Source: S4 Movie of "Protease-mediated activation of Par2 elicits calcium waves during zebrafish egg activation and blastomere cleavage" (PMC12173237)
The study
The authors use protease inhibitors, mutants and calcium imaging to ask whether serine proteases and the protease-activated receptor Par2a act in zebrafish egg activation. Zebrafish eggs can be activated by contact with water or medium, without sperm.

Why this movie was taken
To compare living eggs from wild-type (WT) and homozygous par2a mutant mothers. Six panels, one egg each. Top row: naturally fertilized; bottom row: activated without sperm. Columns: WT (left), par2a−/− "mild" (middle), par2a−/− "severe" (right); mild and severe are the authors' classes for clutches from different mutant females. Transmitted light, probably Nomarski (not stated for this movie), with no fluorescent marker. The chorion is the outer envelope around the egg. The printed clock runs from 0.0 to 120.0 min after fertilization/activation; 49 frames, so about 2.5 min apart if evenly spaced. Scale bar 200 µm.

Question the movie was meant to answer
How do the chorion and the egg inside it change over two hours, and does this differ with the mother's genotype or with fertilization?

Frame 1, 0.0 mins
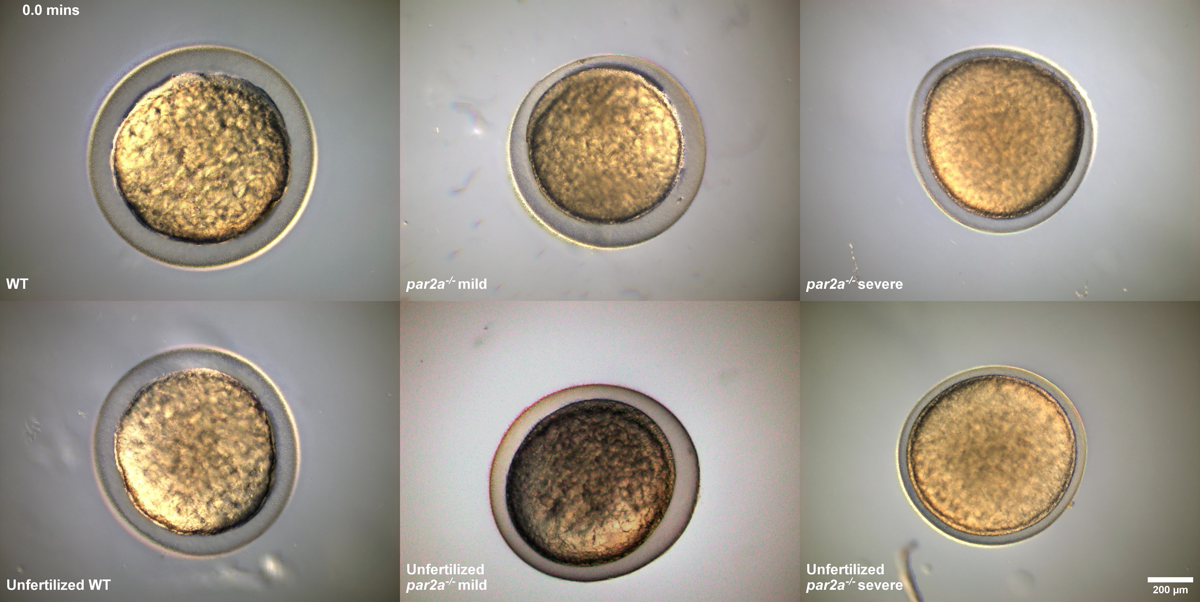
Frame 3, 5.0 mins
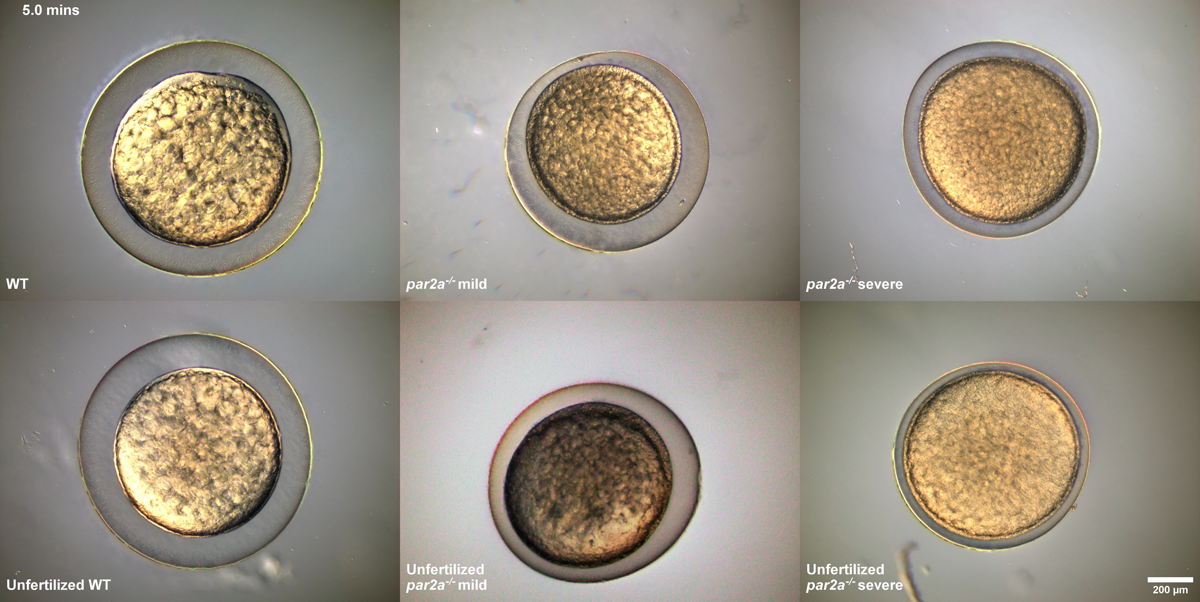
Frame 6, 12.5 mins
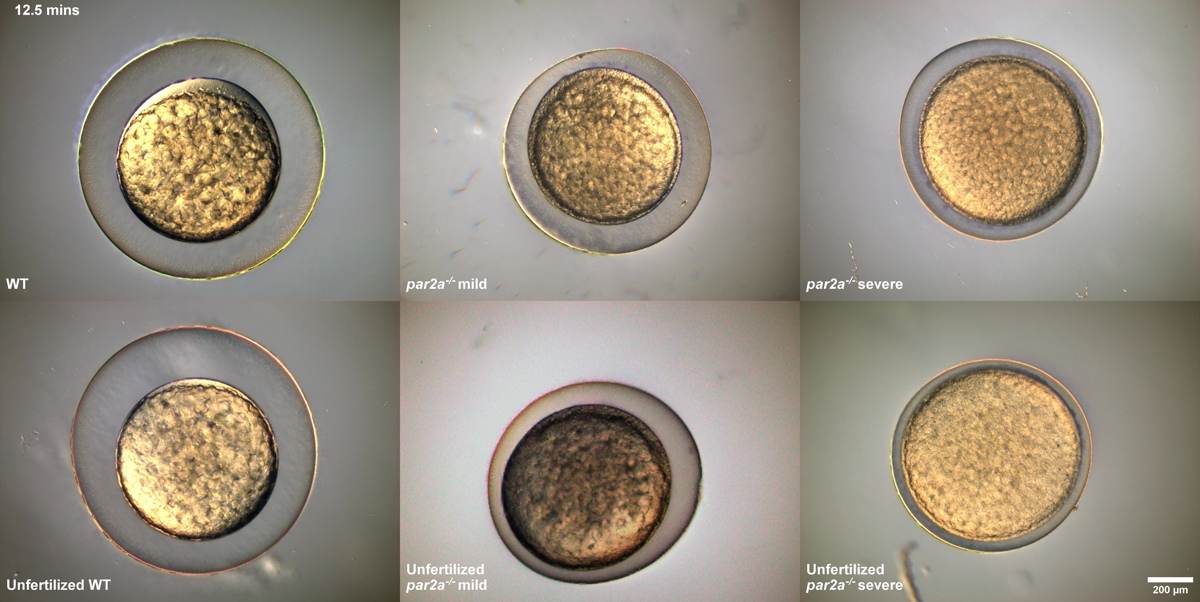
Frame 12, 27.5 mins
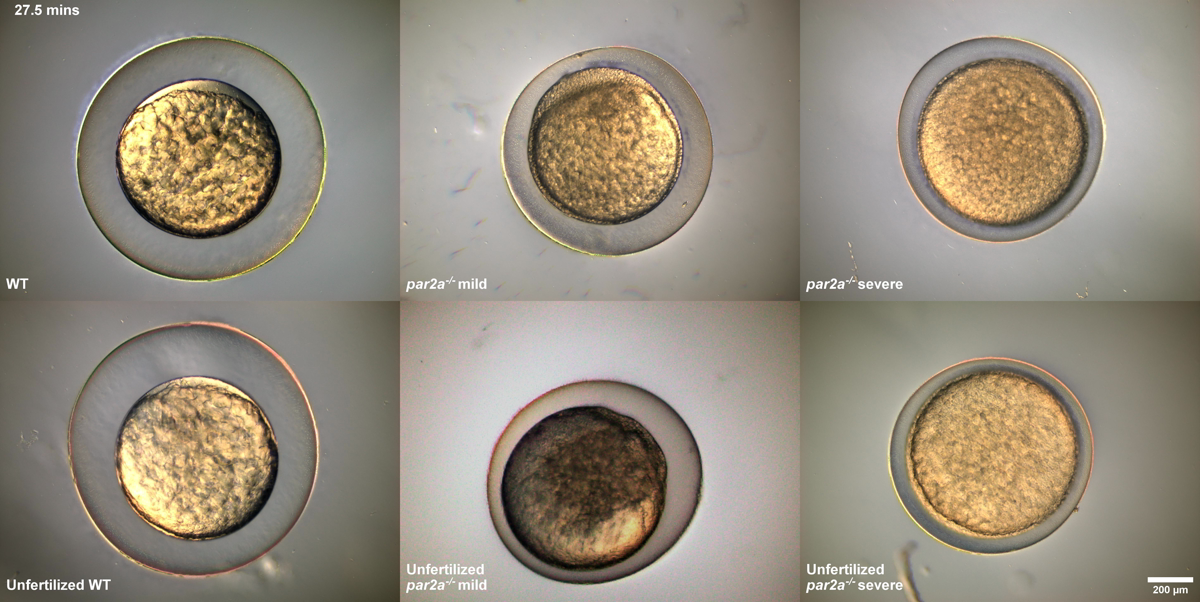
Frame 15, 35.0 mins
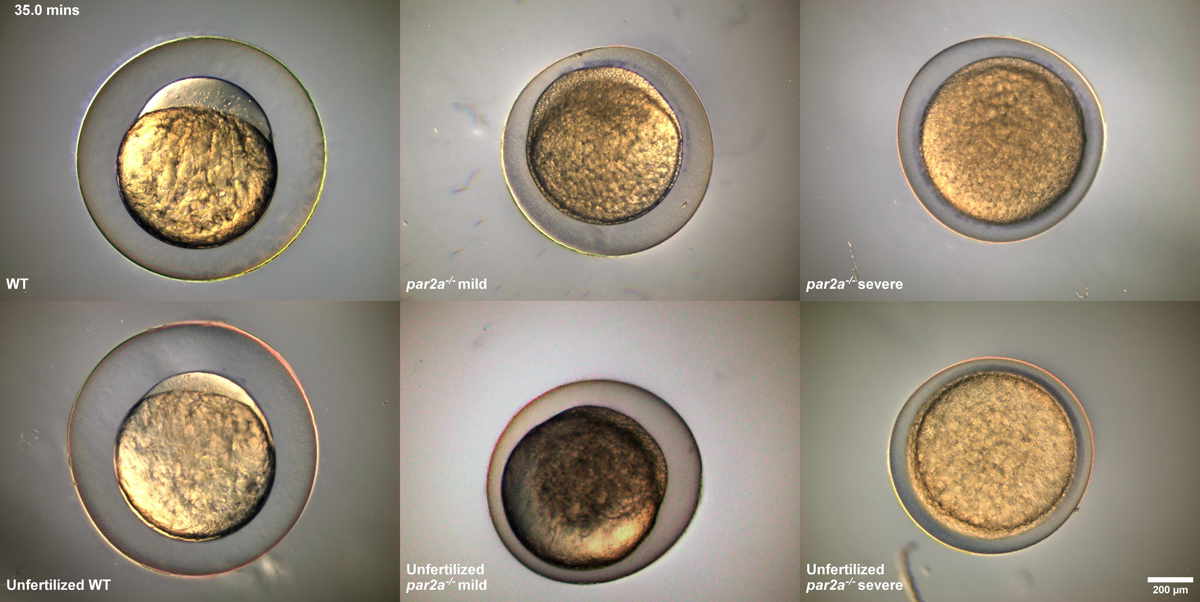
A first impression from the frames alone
Severe eggs already have a finer, more uniform yolk texture than WT at the first frames. Seen: once focus is sharp (2.5-5 min), WT yolk shows coarse globular domains, while severe yolk is finely granular and even. The severe texture stays fine for two hours, whereas WT yolk becomes streaked and then smooth. Established: yolk organization changes during oocyte maturation and again after activation. Inference: part of the severe phenotype may predate activation (oocyte maturation, yolk processing or egg ageing), or yolk reorganization may depend on Par2a within the first minutes. This is an alternative to a purely activation-stage role and could itself hinder streaming.

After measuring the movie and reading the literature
Severe mutant eggs lack coarse yolk texture
In one movie, both eggs from strongly affected par2a mutant mothers lack the coarse, high-contrast yolk pattern seen in both normal eggs from the first sharp frame after activation; whether this was already so before activation was never imaged, and stalled activation is the likelier but unproven reason.

What cannot be tested comes first. No non-activated mutant egg appears in bright field in the movies or figures examined, so nothing here can place the difference before activation. The only other usable movie shows the reverse order at a later stage.

What is seen holds for these eggs. From 2.5 to 15 min, 2 of 2 wild-type eggs have a coarse-to-fine contrast ratio of 1.15-1.55 and 2 of 2 severe eggs 0.63-0.93, without overlap across positions and window sizes. Texture wavelength agrees: about 35-36 against 27-30 um at 5 min. Blur does not produce the difference. But severe eggs carry less contrast at every scale, including the finest. They lack the coarse domains; they do not gain fine grain. The mild eggs split: the fertilized one is near severe, the unfertilized one near wild type.

A newly laid egg has cytoplasm mixed between yolk granules; activation empties cortical granules and draws cytoplasm to one pole. The likeliest account is that severe eggs stay evenly mixed because activation stalls. The paper shows granules and actin meshwork retained and no blastodisc. Wild-type eggs blocked with aprotinin look evenly fine-grained, by eye. IP3 or ionomycin lets severe eggs lift the chorion, form a blastodisc and cleave, so their yolk state does not by itself prevent streaming. Two fertilized mutant eggs coarsen slowly over 30 min, while the unfertilized severe egg does not.

Several results go against this. Wild-type eggs in 500 uM 2-APB fail to segregate but look coarse. Wild type was already coarse at the first sharp frame and its ratio stayed flat, so no coarsening was watched. One mild egg with near-severe texture still cleaved. A lower contrast at all scales is also what different lighting, tilt or focal depth could give, with one egg per panel.

A pre-activation difference therefore stays open. It would resemble maternal mutants with small yolk globules and poor chorion lift, but those eggs are opaque and were measured in oocytes, while severe par2a eggs are translucent. Egg ageing alone fits poorly with females keeping their class over three clutches.

The paper pictures the difference in S4 Fig without describing or measuring it. The deciding test is to image squeezed eggs held in Hank's/BSA from wild-type, mild and severe females at matched focus, several per female, then follow them through activation with and without IP3.

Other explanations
1. Pre-activation difference (oocyte maturation, yolk sizing, ageing), about 20%. For: present at the first sharp frame and flat in WT; known maternal genes give small yolk globules; at 0.5 min severe looks slightly finer by eye. Against: severe eggs are translucent, unlike the opaque mutants; similar clutch size; rescue, which excludes a blocking defect, not a harmless one; inhibitor phenocopy. Ageing alone is less likely because females keep their class over 3 clutches each (4 females), though one strong female varied (blastodisc absent 7-33%).
2. Orientation, focal depth, illumination, about 20%. For: single eggs under different light; severe contrast is lower in all bands, as optics could give; S5 reversed. Against: both severe eggs agree; equal blur keeps the order.
3. Egg or female variation unrelated to par2a, about 10%. For: n=1 per panel, mild pair disagree. Against: S5D clutches lean the same way by eye.

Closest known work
PMC11302925 (opened, passages), nearest: p33bjta, over easy and black caviar oocytes have smaller yolk globules (3.87, 5.95, 9.25 vs 14.6 um); p33bjta and over easy eggs are opaque with impaired yolk cleavage, retained cortical granules and reduced chorion elevation. spotty, p28tabj and kazukuram change how cytoplasm lies in the yolk cell during segregation. Same: altered yolk or cytoplasm pattern with poor activation. Differs: globules sectioned and measured, opaque eggs, other genes. Left as new: only that severe par2a eggs lack coarse contrast (2 of 2 eggs), unmeasured in print as far as searched.
PMC10284390 (opened, passages): yolk granule fusion in maturation about doubles cross-section and moves cortical granules outward; Par2a not tested.
PMC11821946 (opened, passages): review; incomplete activation can reflect oocyte immaturity.
PMC7055395, PMC7518430 (abstracts only): maternal mutants with poor chorion elevation.

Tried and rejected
Frame 1 (soft, all eggs 37-42 um). Defocus of severe eggs. Added fine grain from retained cortical granules (fine contrast is lower in severe). Early coarsening of WT as proof of activation-dependence (small wavelength rise within window spread; ratio flat). Single-window autocorrelation (noisy). Shrink control only partly linear. S1, S7, S10 for pre-activation texture (not resolved). S5 as repeat (reversed). Literature search on egg ageing: no zebrafish test found.

